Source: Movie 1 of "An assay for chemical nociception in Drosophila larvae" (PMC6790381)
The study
The authors set up a behavioural assay in which a small drop (1.5 µl) of acid solution, or water as control, is pipetted onto the posterior end of a freely moving Drosophila larva, and the larva's behaviour is then watched for about 10 s. They use it to ask which neurons take part in the response to noxious chemicals.

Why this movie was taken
It is the baseline reference for the assay, apparently a larva with no solution applied (water and acid exposures are in separate movies). One larva is seen on a dark, speckled surface in a single greyscale-looking view, with no fluorescent marker and no labels. The assay uses mid-third instar larvae on polystyrene plate covers; the stage, genotype (w1118 is the paper's control strain) and surface are not stated for this movie. Frame interval, playback speed and scale are not given. Which end of the larva is the head is not labelled.

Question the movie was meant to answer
What does a larva do on this surface when no chemical stimulus is given?

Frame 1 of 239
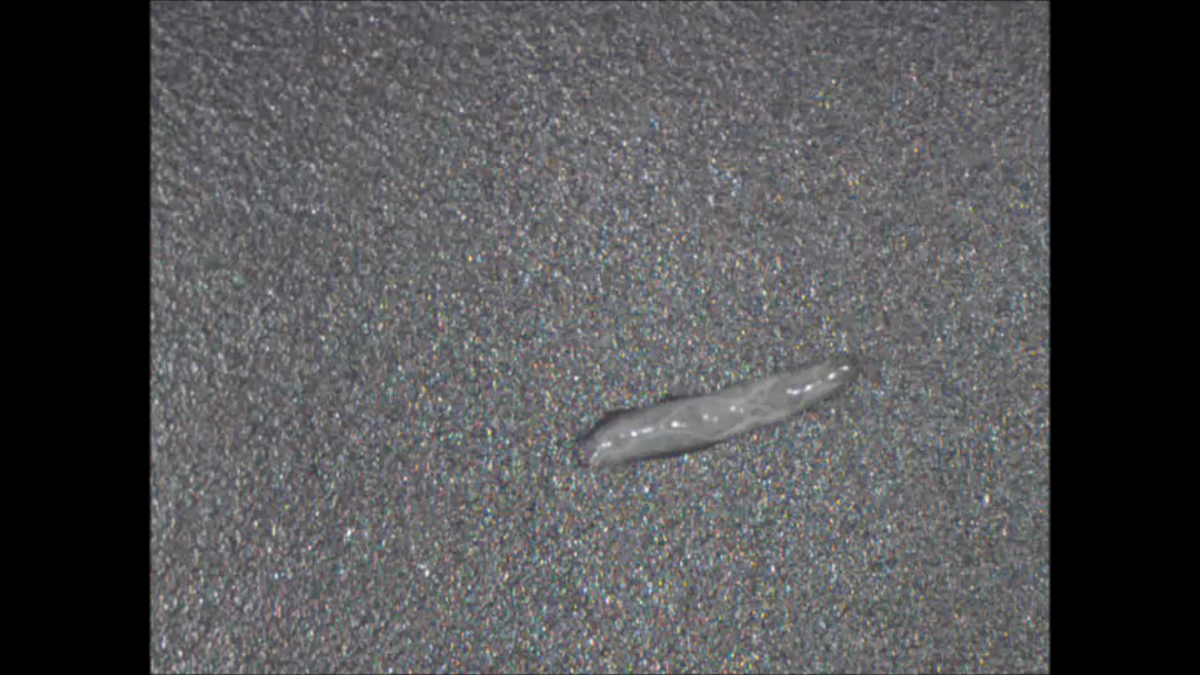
The animal is a Drosophila larva, a soft tube of segments whose body-wall muscles pull against a pressurised body cavity and a flexible cuticle. In larvae generally, motor circuits in the ventral nerve cord drive forward crawling by sending a wave of segmental contraction from tail to head, and the animal breaks runs with pauses, head sweeps and turns. Sensory neurons tile the body wall: proprioceptors report each contraction, and class IV dendritic arborisation neurons, spread beneath the epidermis, detect harmful stimuli and can trigger bending, rolling and fast escape crawling. The assay challenges this system with acid on the posterior end; here, apparently with nothing applied, the movie should show the behaviour against which such responses are judged.

At this moment the larva lies extended and almost straight, with no tight C-shaped bend of the kind that accompanies rolling, and no drop is visible on it. The narrower end is probably the head and the broader, blunter end the tail, though only the direction of travel can support that. Pale lines running lengthwise through the translucent body wall are probably the main tracheal trunks, the air tubes. One posture cannot tell us whether the larva is crawling or paused.

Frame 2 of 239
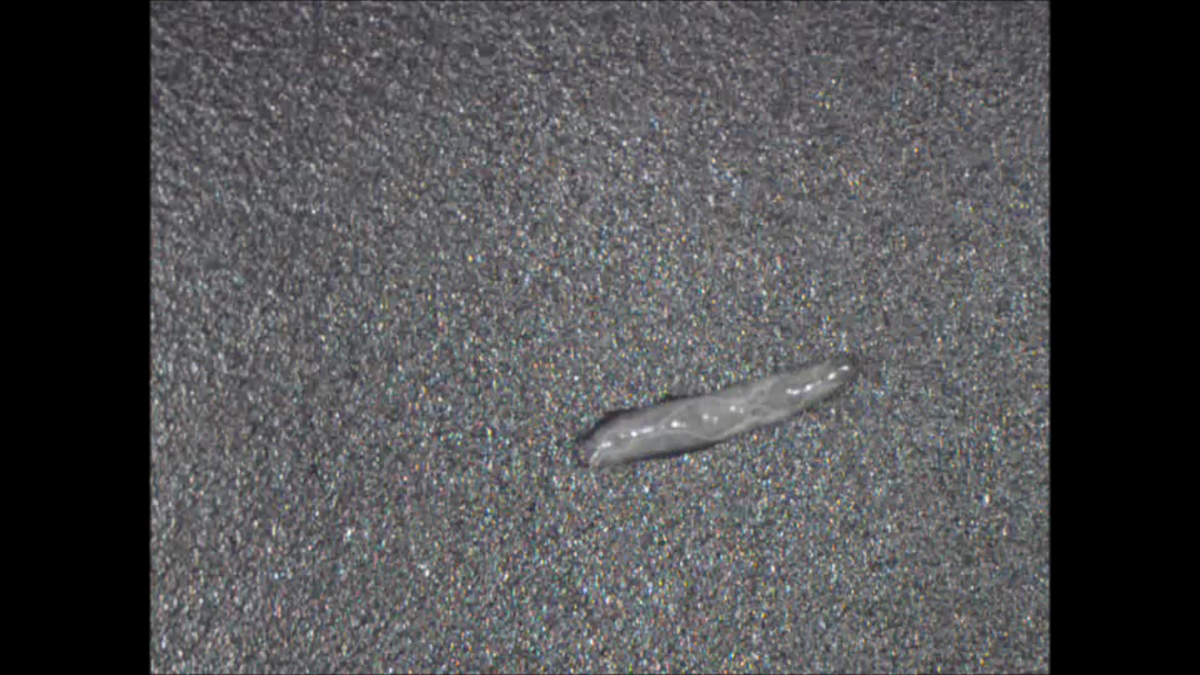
The larva has not visibly changed over this single frame step: both ends hold the same place on the surface, the body keeps its length and slight curve, and the tracheal lines have not shifted inside the body wall. No segment has measurably shortened or widened, so no contraction wave can be followed between these two frames.

That does not show that the larva is paused. In other recordings, one peristaltic wave in a crawling larva takes roughly a second, so neighbouring frames may simply fall too close together to catch its progress; the frame interval here is not given. The stillness does argue against a fast movement at this instant, such as rolling, which would be expected to shift the tracheae sideways across the body. Which end is the head remains unsettled until the animal travels.

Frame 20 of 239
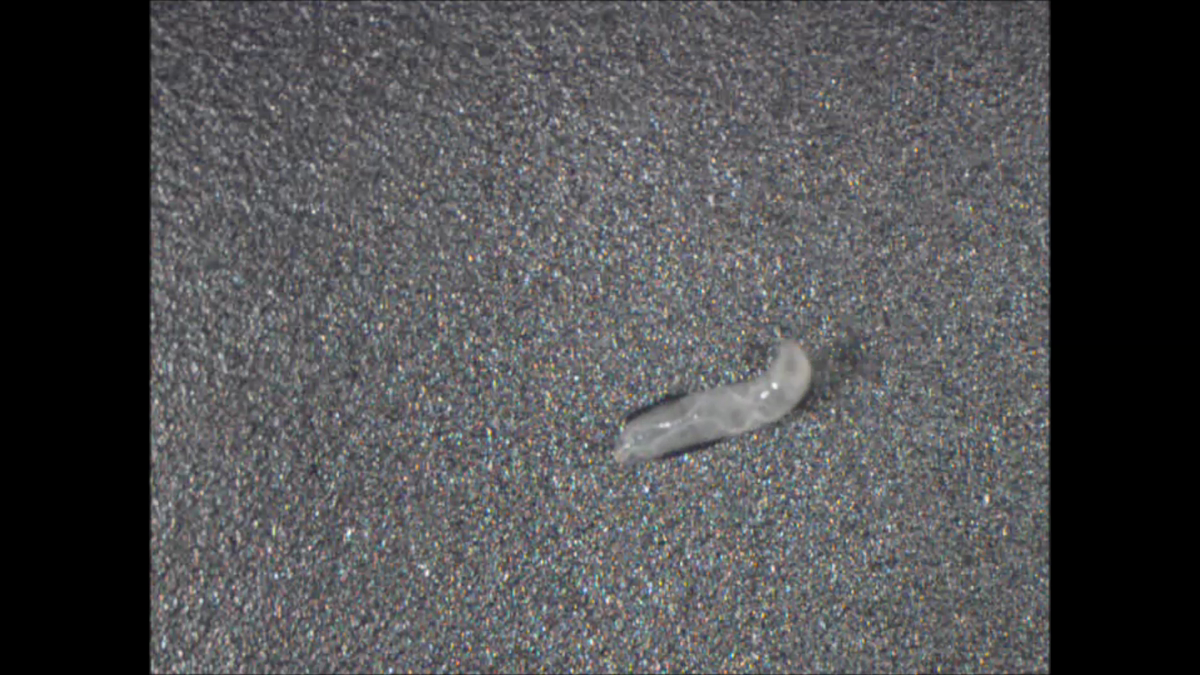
The larva draws its tail forward, then swings its front end to one side, a change from crawling to exploratory turning. The broad end advances while the narrow end holds its place, so the body shortens and thickens. Contraction then appears to reach the front: the narrow end pulls back and curls sideways instead of reaching straight ahead. This order supports the earlier guess that the narrow end is the head, and the small pale projections at the trailing end are probably the posterior spiracles.

In larvae generally, thoracic and anterior abdominal muscles contracting more strongly on one side bend the front during a head sweep, letting head sense organs sample a new direction. That is the likely process here, though no neural or muscle activity is visible. The rear stays fairly straight and the body does not roll, so the bend alone need not signal nociception. Whether it becomes a new heading remains to be seen.

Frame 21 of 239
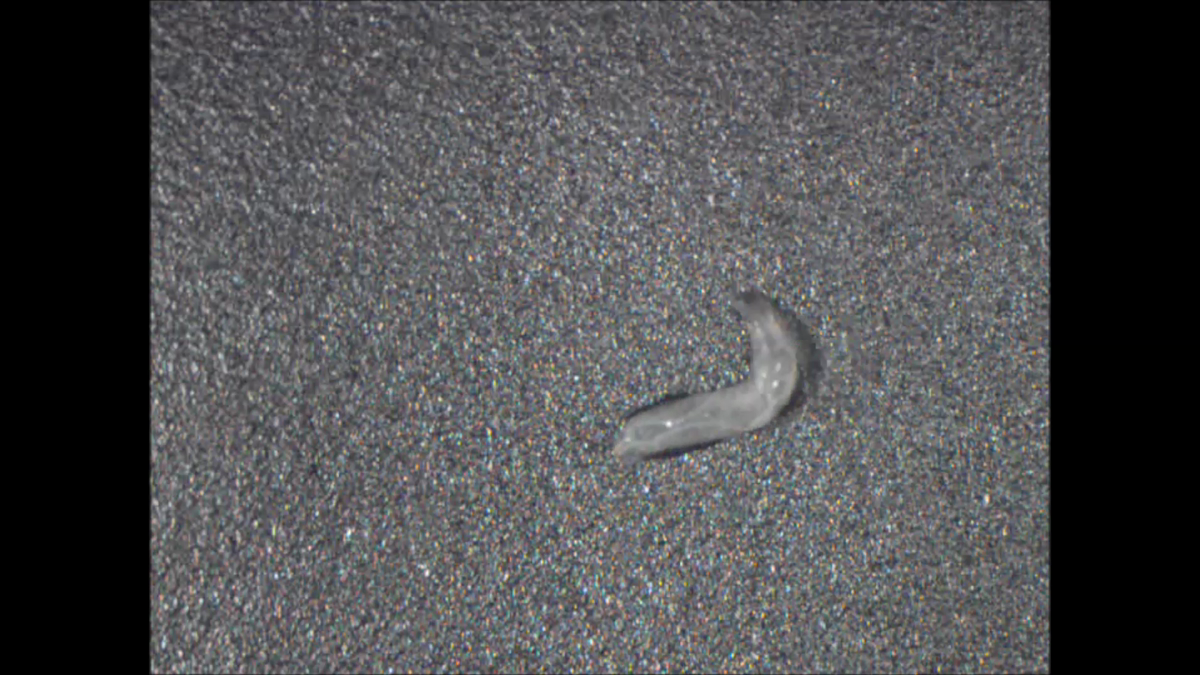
The larva turns its sideways curl into a long reach. The front segments extend and narrow, carrying the head well out to the side at roughly a right angle to the rear, while the tail holds its place as an anchor. Longitudinal muscles in the front segments are probably relaxing while pressurised body fluid pushes the segments out. Stronger contraction on the inner side would keep the bend, which now lies near mid-body.

The tip is darker, perhaps because the head is lifted or the dark mouthparts show through. The extension fits a wide head sweep, but the rear has not yet followed, so a new heading is not established. The tracheal lines still run lengthwise along the rear, with no sign of rolling. A strong bend can therefore occur here apparently without acid.

This large one-frame change weakens my earlier suggestion that neighbouring frames are too close to show movement; the larva may have been briefly paused at the start.

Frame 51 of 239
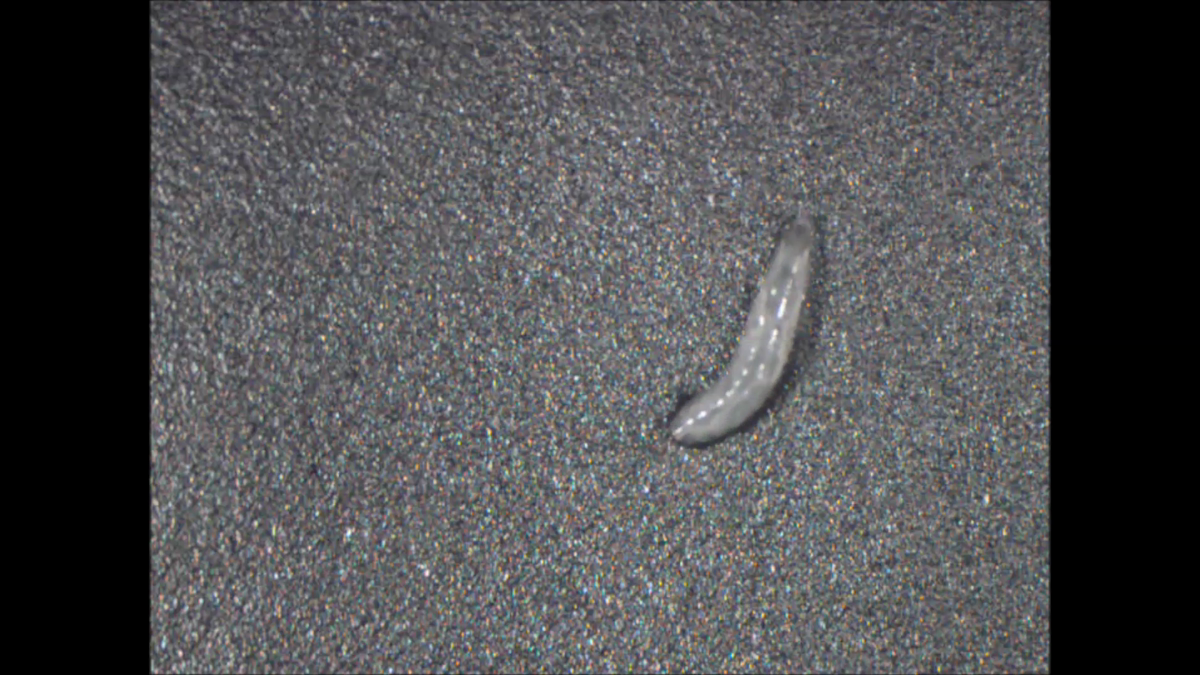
The larva commits to the turn: it crawls off along the direction its head explored, and the rear follows. At first it holds the bent posture almost unchanged. The head then uncurls and reaches forward, the tail is drawn up behind it, and the right-angle bend opens into a shallow curve as the rear swings into line. A second reach carries the narrow end further out while the tail advances again, making that end the head with much more confidence.

The one-sided contraction has probably given way to symmetrical peristalsis. In other studies of crawling larvae, the head and tail move forward together early in each stride before the wave crosses mid-body; the paired advances here fit that, though the wave itself is not resolved. Travel is lengthwise, without rolling.

The gradual pace here suggests that the jump between frames 20 and 21 may reflect missing frames, so it is weak evidence for an initial pause.

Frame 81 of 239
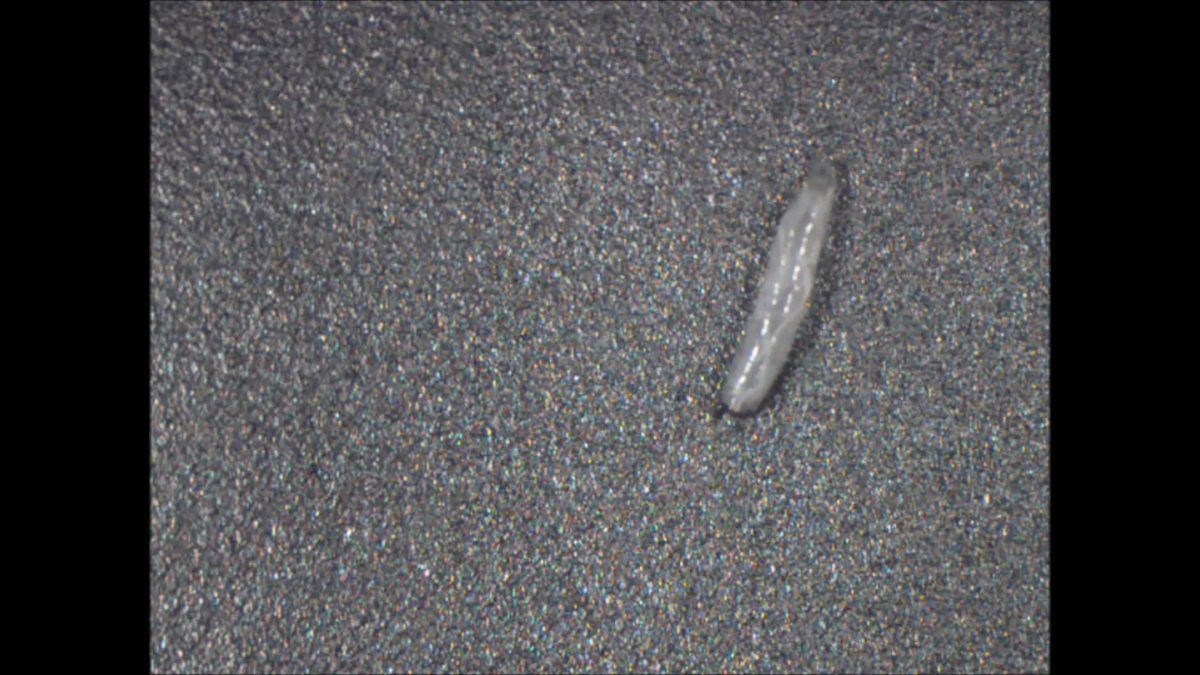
The larva settles into forward crawling on its new heading: it repeatedly reaches with the head while bringing the rear forward, and advances roughly a quarter of its body length. Twice, the narrow head end shortens into a darker, blunter tip and then extends again further ahead. Meanwhile the tail keeps advancing and swings into line, so the curve left by the turn nearly disappears.

This rhythm suggests about two strides. Probably the head retracts and the mouth hooks grip as each contraction wave ends, then body fluid pressure helps push the front out again; neither the hooks nor the waves are resolved. The posture barely changes between advances, which could be a brief rest or repeated frames.

The tail also leaves a small dark mark, a few per cent of body length across, where it sets down in the second half of the run. It stays on the surface as the tail lifts away, so it is more likely moisture, excreted or carried, than shadow.

The earlier use of the tracheal lines against rolling needs caution, because their bright beads may be reflections that would stay put in a roll. The steady lengthwise travel remains better evidence for ordinary crawling.

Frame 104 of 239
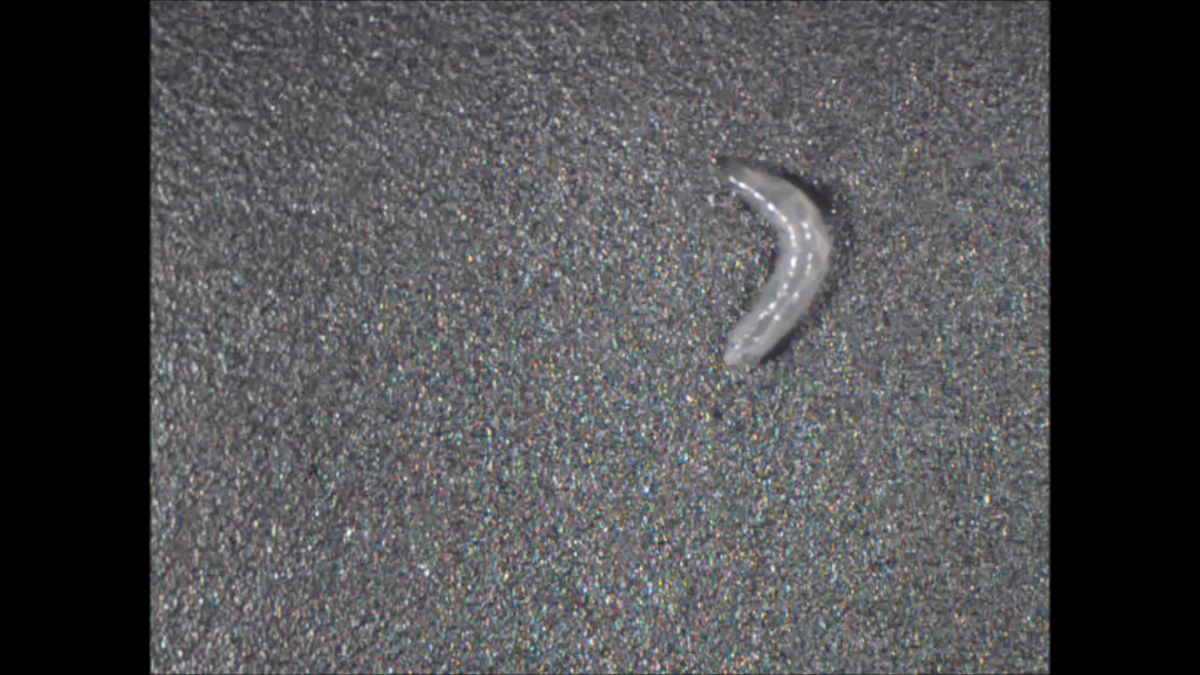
The larva interrupts its run and makes a second wide head sweep. It first finishes an advance, head then tail, and hardly moves for a few frames. The head then draws back, shortening the front, before curling to one side and reaching out roughly at a right angle to the rear. The bend starts in the front segments and spreads toward mid-body as the head extends, while the tail stays almost in place.

This repeats the order of the first turn: pause, retraction, curl, reach. The motor circuits have probably switched from symmetrical waves to stronger contraction on the inner side, with body fluid extending the front. Passing through intermediate postures, this sweep supports missing frames as the cause of the earlier jump.

The larva now forms a broad C without evident rolling. Apparently without acid, it can therefore bend this far during exploration, so a C shape alone would not identify nociception. The rear has not yet turned to follow.

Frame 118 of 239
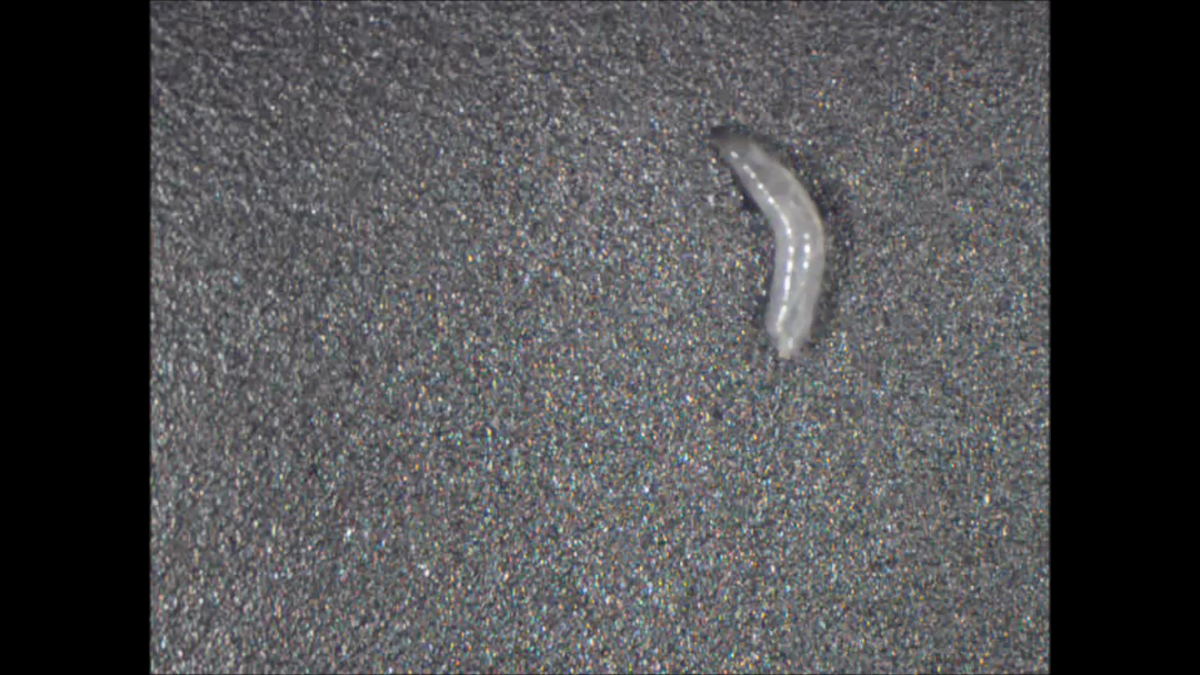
The larva turns its second sweep into a new heading: the head reaches out obliquely and the rear swings round behind it, opening the broad C into a shallow curve. At first the bent posture is almost held. The head then extends while the tail is drawn up and becomes blunter. Next, the rear moves mainly sideways, toward the outside of the bend, and the posterior projections reappear as the tail lengthens again. Mid-body moves much less than the tail.

The near-simultaneous movement of head and tail again fits the start of a stride, although no complete peristaltic wave can be followed. Probably the one-sided contraction is easing and the tail has briefly loosened its grip, so the straightening body can swing it into line. The head's later slight pullback may mark the front shortening or repositioning.

As after the first sweep, reorientation follows exploration, with no evident roll. This swing realigns the body but adds little forward travel so far.

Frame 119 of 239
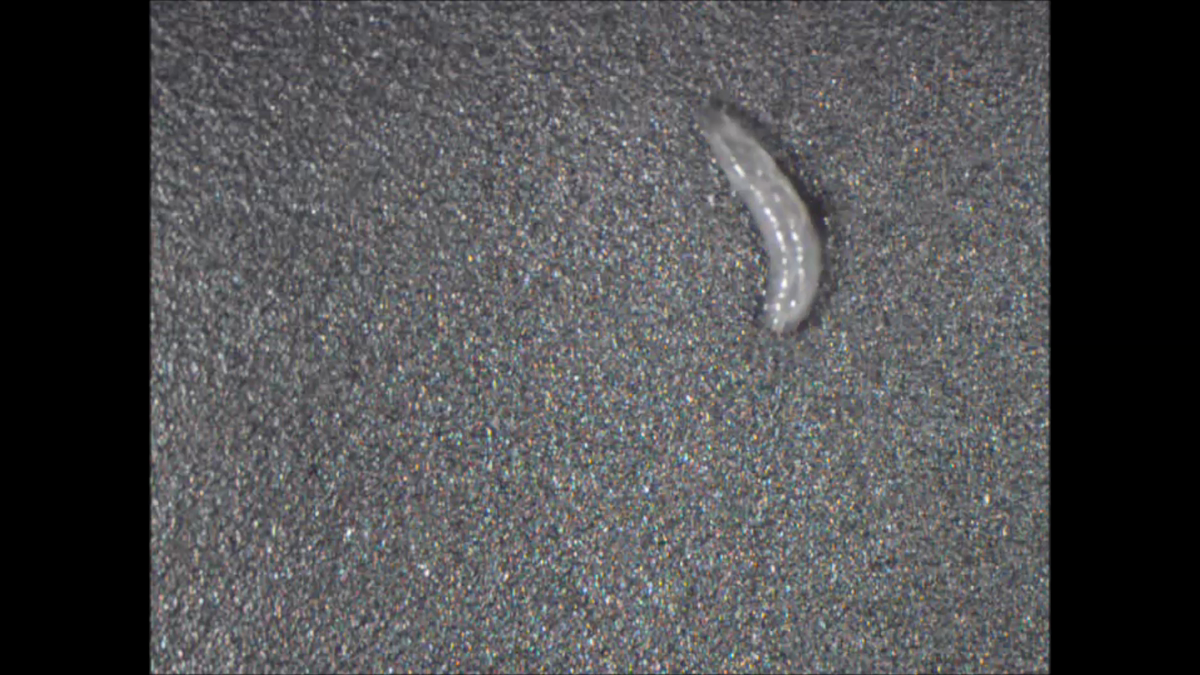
The larva now turns its realigned posture into forward travel. The head reaches ahead along the new heading and the tail is drawn up behind it, each by about a tenth of body length, so the body as a whole keeps nearly the same length. The front segments straighten and taper, while the tail becomes blunter and its projections are harder to see. This is the forward progress that the previous swing lacked.

The paired advance of both ends again fits the start of a stride: posterior muscles probably shorten and lift the tail forward as the gut and body fluid are pushed ahead, helping the front extend. No contraction wave is visible between the two postures, and missing frames could hide intermediate steps, so this jump says little about speed.

The second row of bright beads now runs further forward, perhaps through a slight tilt or changed reflection, but the lengthwise displacement offers no evidence of rolling.

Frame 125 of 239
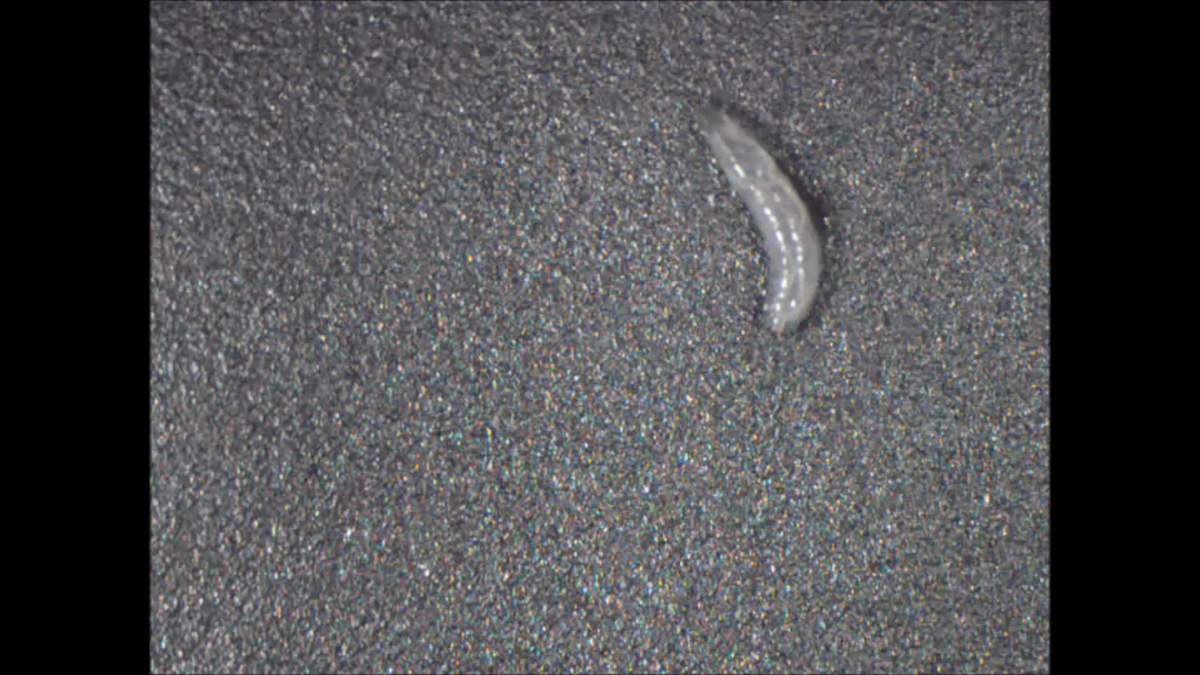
The larva does not visibly change over these six frames: the head stays extended along the new heading, the tail keeps its blunt, drawn-up shape, and no segment shortens between them. So the stride that seemed to be starting cannot be followed any further here.

The larva may be resting between strides, with the tail and front segments both in contact with the surface and the body wall holding steady tension. However, if the last advance really caught the start of a stride, a wave should now be passing through mid-body, and larvae do not usually freeze partway through one. Even the bright beads along the body keep their places, so repeated frames after a skipped step are at least as likely as a true pause. The hold therefore should not be counted as resting time, and it shows neither bending nor rolling.

